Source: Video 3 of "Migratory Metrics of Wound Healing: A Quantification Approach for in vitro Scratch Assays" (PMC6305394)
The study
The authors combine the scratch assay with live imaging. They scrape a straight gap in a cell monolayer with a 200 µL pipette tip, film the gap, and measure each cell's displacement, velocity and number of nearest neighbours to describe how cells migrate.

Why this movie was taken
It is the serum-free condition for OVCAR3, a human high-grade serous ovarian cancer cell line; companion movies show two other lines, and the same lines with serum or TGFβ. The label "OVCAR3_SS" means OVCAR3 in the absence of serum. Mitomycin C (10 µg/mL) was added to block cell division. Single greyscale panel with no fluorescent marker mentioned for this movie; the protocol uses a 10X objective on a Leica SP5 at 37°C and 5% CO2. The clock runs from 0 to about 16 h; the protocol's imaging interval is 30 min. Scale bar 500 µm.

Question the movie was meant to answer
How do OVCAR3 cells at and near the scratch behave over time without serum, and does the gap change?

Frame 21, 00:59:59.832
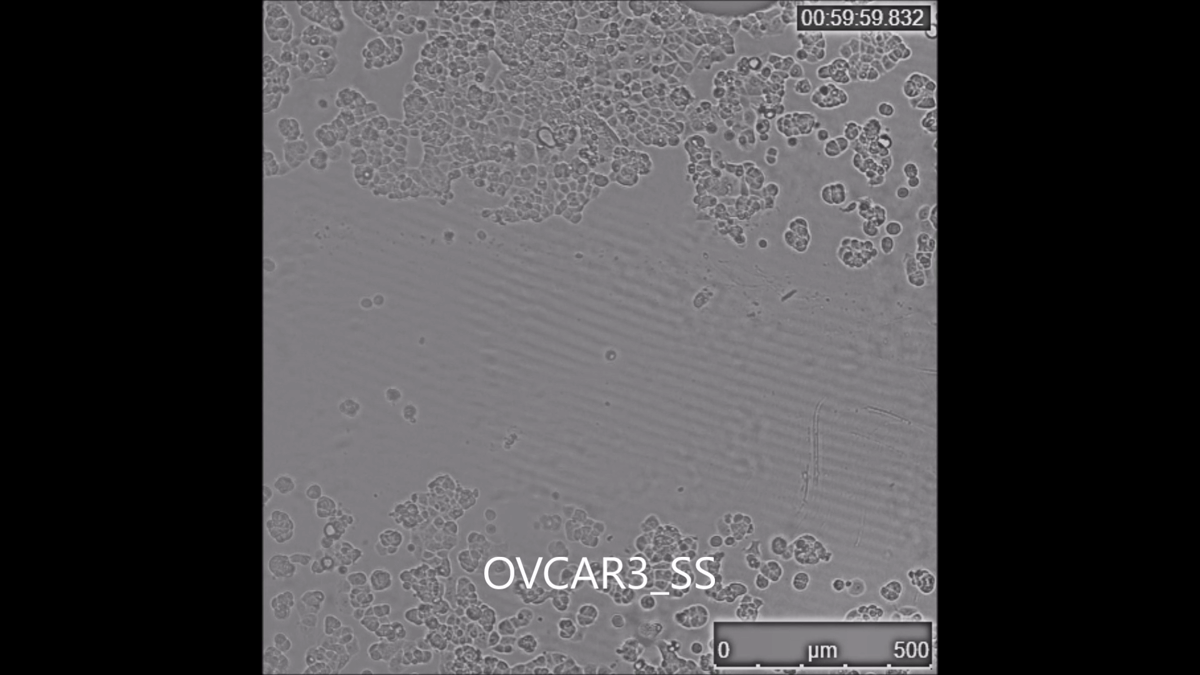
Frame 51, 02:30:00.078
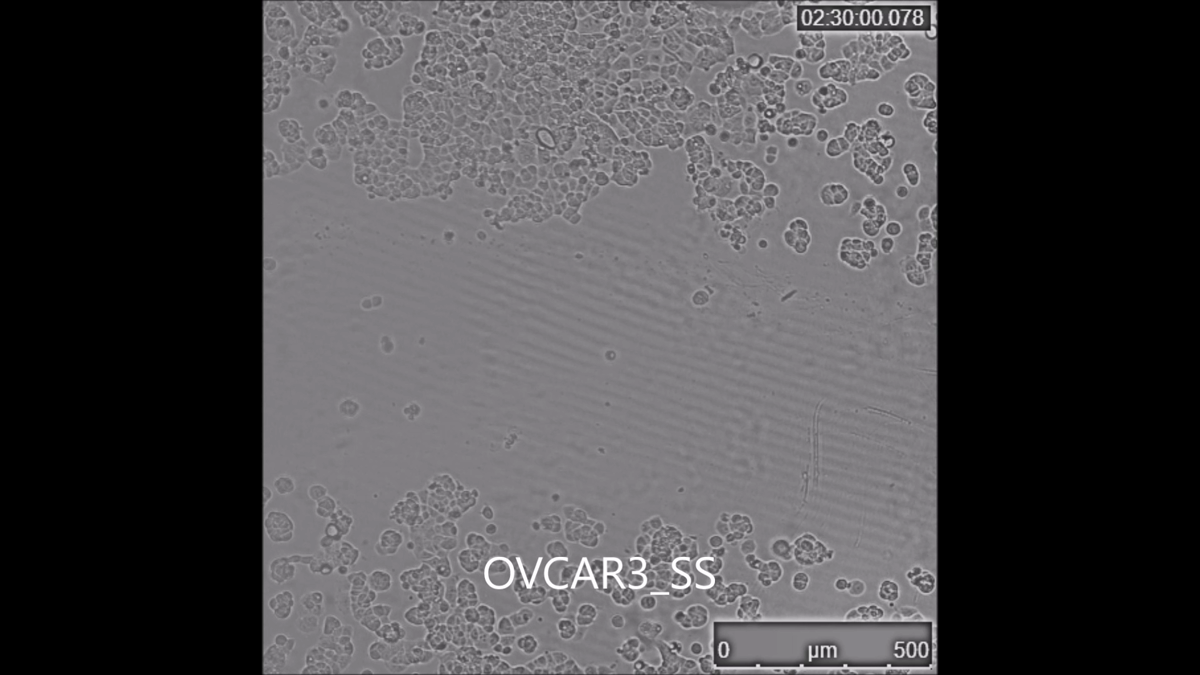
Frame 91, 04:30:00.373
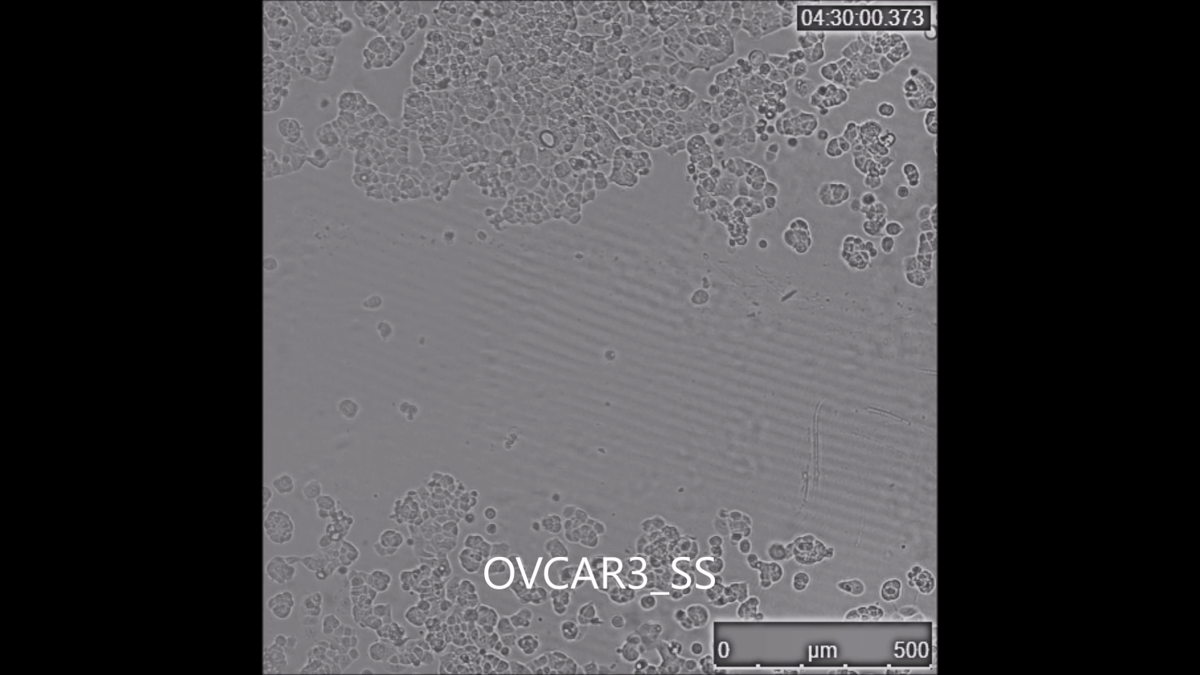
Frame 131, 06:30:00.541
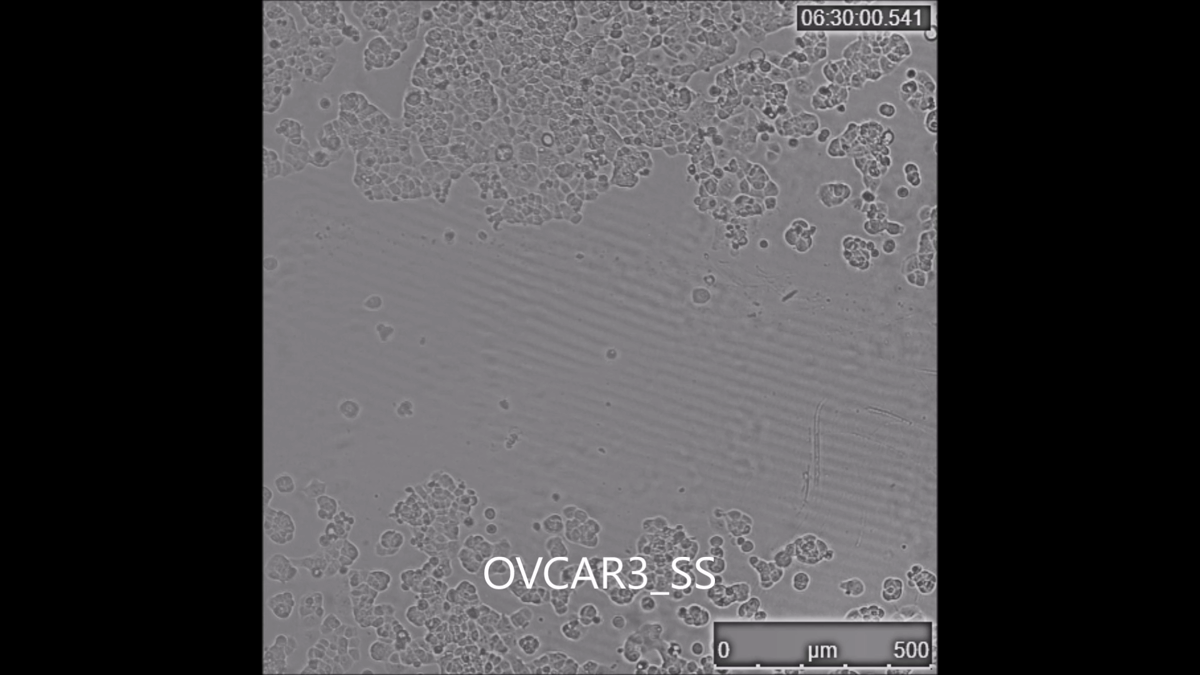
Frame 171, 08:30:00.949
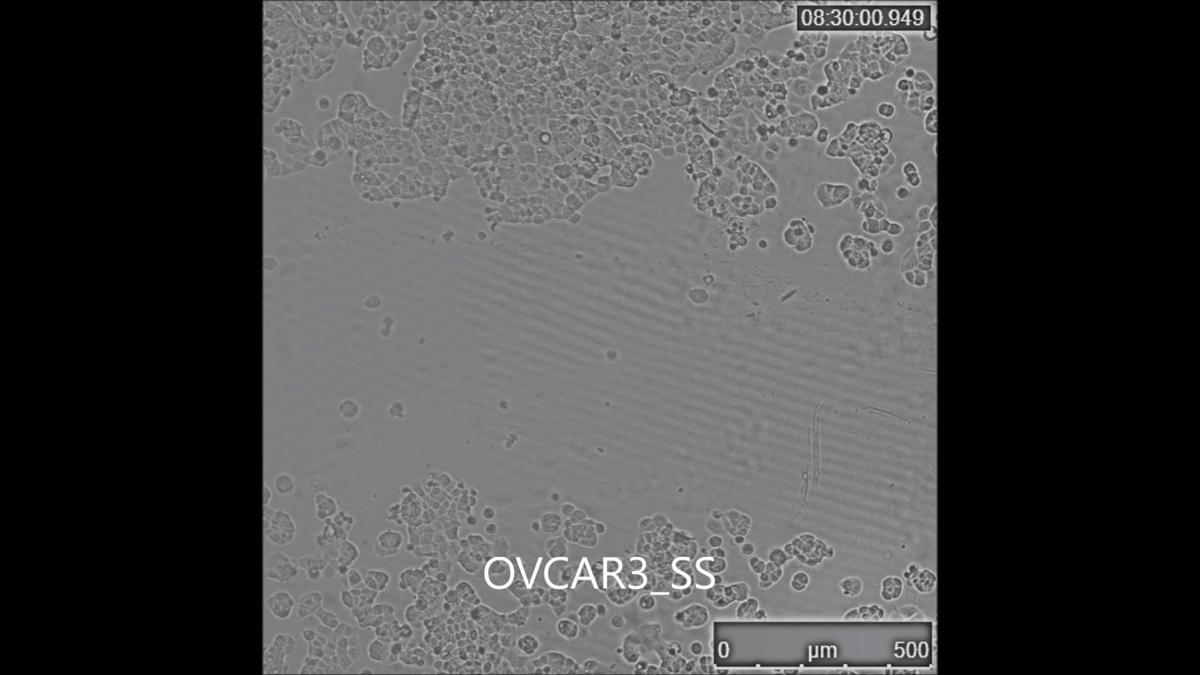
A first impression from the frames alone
Cells seal an enclosed hole while the free margin of the same sheet stays still. Seen: a hole of about 45 by 80 µm narrows steadily, is a slit by 08:30 and is closed by about 09:00, while the gap narrows by only about 3%. Known: in other epithelia, small enclosed holes can close by rim actomyosin contraction, crawling, or both, whereas an open edge depends more on sustained traction. Inference: serum-free, division-blocked OVCAR3 cells may keep enclosure-dependent closure while lacking outward migration. The absolute rim speed is only a few µm/h, so a slow advance like this is easily missed across a wide gap. Geometry must therefore be tested against equal edge speeds.

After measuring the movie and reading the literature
Small hole seals while wide scratch barely moves
In one serum-free ovarian cancer movie, a small bare hole inside the cell sheet seals in about nine hours while the nearby scratch edge creeps only a few micrometres; the hole has little distance to cover, and its rim also moves about two to four times faster than a typical stretch of scratch edge.

What failed or could not be run comes first. No label for actin, myosin or cadherin exists, so mechanism is untested. There is one movie per condition, so the role of serum is untested. The faster-rim pattern did not repeat in the serum or TGFβ OVCAR3 movies. A curvature law I tried was largely reproduced when time was reversed, and was dropped.

The observation itself holds. A patch of bare dish about 40 by 78 µm sits in the cohesive sheet behind its margin. Its interior looks like the open scratch and its rim moves continuously, with little stage drift. Area falls from 1829 µm² at 0.5 h to 473 µm² at 8.5 h and the hole is gone at about 9 h; a second mask agrees. The scratch loses about 4%. Its cohesive margin is slow rather than still, 4.6 µm in 8.5 h.

Does the rim outpace the free edge? By nearest distance it runs at 1.6-1.9 µm/h against free-edge medians of 0.7-0.4, a ratio of 2.3 to 5 that depends on the interval. By inward offset, a stricter metric, the ratio is 2 to 3 and the hole stays inside the free-edge 95th percentile. Counting every hole in the serum-free movie, 8 of 8 exceed the free-edge median to 4.5 h and 6 of 8 are more than twice it. Left and right free edges are equally slow, so this is not a fast region. The same count is 8 of 16 in serum and 3 of 7 with TGFβ. Hole sizes differ, and several serum-free holes lie between loose islands.

Lying behind the margin is not sufficient: the large bay beside the hole advanced more slowly than the free edge. Closure was lopsided, the left rim about twice as fast as the right, with little movement of whole lobes. I infer local spreading or crawling across a short distance; an uneven contractile cable cannot be excluded.

So the simplest account is that a small hole has little distance to cover, with a local two- to four-fold speed-up in this one movie. The first reader's inference of a retained enclosure programme is possible but not shown.

The source paper plots the flat serum-free OVCAR3 curve (Fig 5A); Figures 6 and S3 class the line as passively collective; the passages read do not mention holes. Small gaps closing where large ones stall, and geometry setting edge speed, are established in MDCK and HaCaT. What is left as new is an ovarian, serum-free example.

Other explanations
1. Enclosure-triggered contractile closure retained while outward migration is lost (first reader): about 15-20%. For: SS 8 of 8 holes faster than the free median. Against: free edge still moves; large bay slower than free edge; focal rim uneven. Unevenness does not exclude an uneven cable. Cannot be tested here.
2. Pure equal edge speed: about 20% for the SS field. For: focal hole is within the free-edge 95th percentile by inward offset; fits serum (8 of 16) and TGFβ (3 of 7). Against: SS 8 of 8 above median.
3. Whole lobes drifting together: unlikely. Optical flow over 8.5 h: +3.2 µm left, +1.5 µm right, against a gap control of +0.7 (x) and +1.3 (y); net closing motion under 2 µm of about 40 µm. Cell flattening/spreading is not excluded and overlaps the best explanation.
4. Artefact (focus, refractile cell, drift): under 3%.

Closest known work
Nearest, PMC4510701 (opened): MDCK gaps; hole-like curved edges advance faster, edges protruding into the gap slower; actomyosin cable and crawling depend on curvature. Same: edge speed depends on geometry within one sheet. Differs: MDCK in serum, engineered shapes, actin imaged.
PMC4309897 (opened): HaCaT close 100-µm non-adhesive gaps, 200 µm barely advance. Same: small closes, large stalls. Differs: non-adhesive gaps.
PMC12527913 (opened): edge curvature selects migration mode in engineered and natural MDCK edges.
PMC4831833 and PMC3053312: abstracts only; confinement geometry sets edge speed; wounds can close by crawling alone.
Left as new: only the cell type and serum-free setting (8 SS holes, one movie). No OVCAR3 hole-closure paper surfaced in 10 searches at most.

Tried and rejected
1. Curvature law: steep forwards in time, but at 0.5-h lag nearly the same when time is reversed in SS, and largely so at longer lags. The time-antisymmetric part in SS at 4 h is about 0.8 µm/h concave, 0.33-0.38 flat or mildly protruding, 0.6 at the most protruding; TGFβ shows no concave advantage. Not used.
2. First comparison used the 6.5-h interval (4x, none as fast). Other intervals and the inward-offset metric give 2-3x and no excess over the 95th percentile; claim narrowed.
3. Coarse mask loses small holes early and censors values; fine mask used instead. On the coarse mask the bay matched the free edge (5.2 v. 4.6 µm in 8.5 h); on the fine mask it was slower.
4. SS total interior bare area (5.06, 7.73, 5.12 x10^4 µm² at 0, 0.5, 16 h) is unusable because island regions merge with the gap; TGFβ last point spoiled by debris.

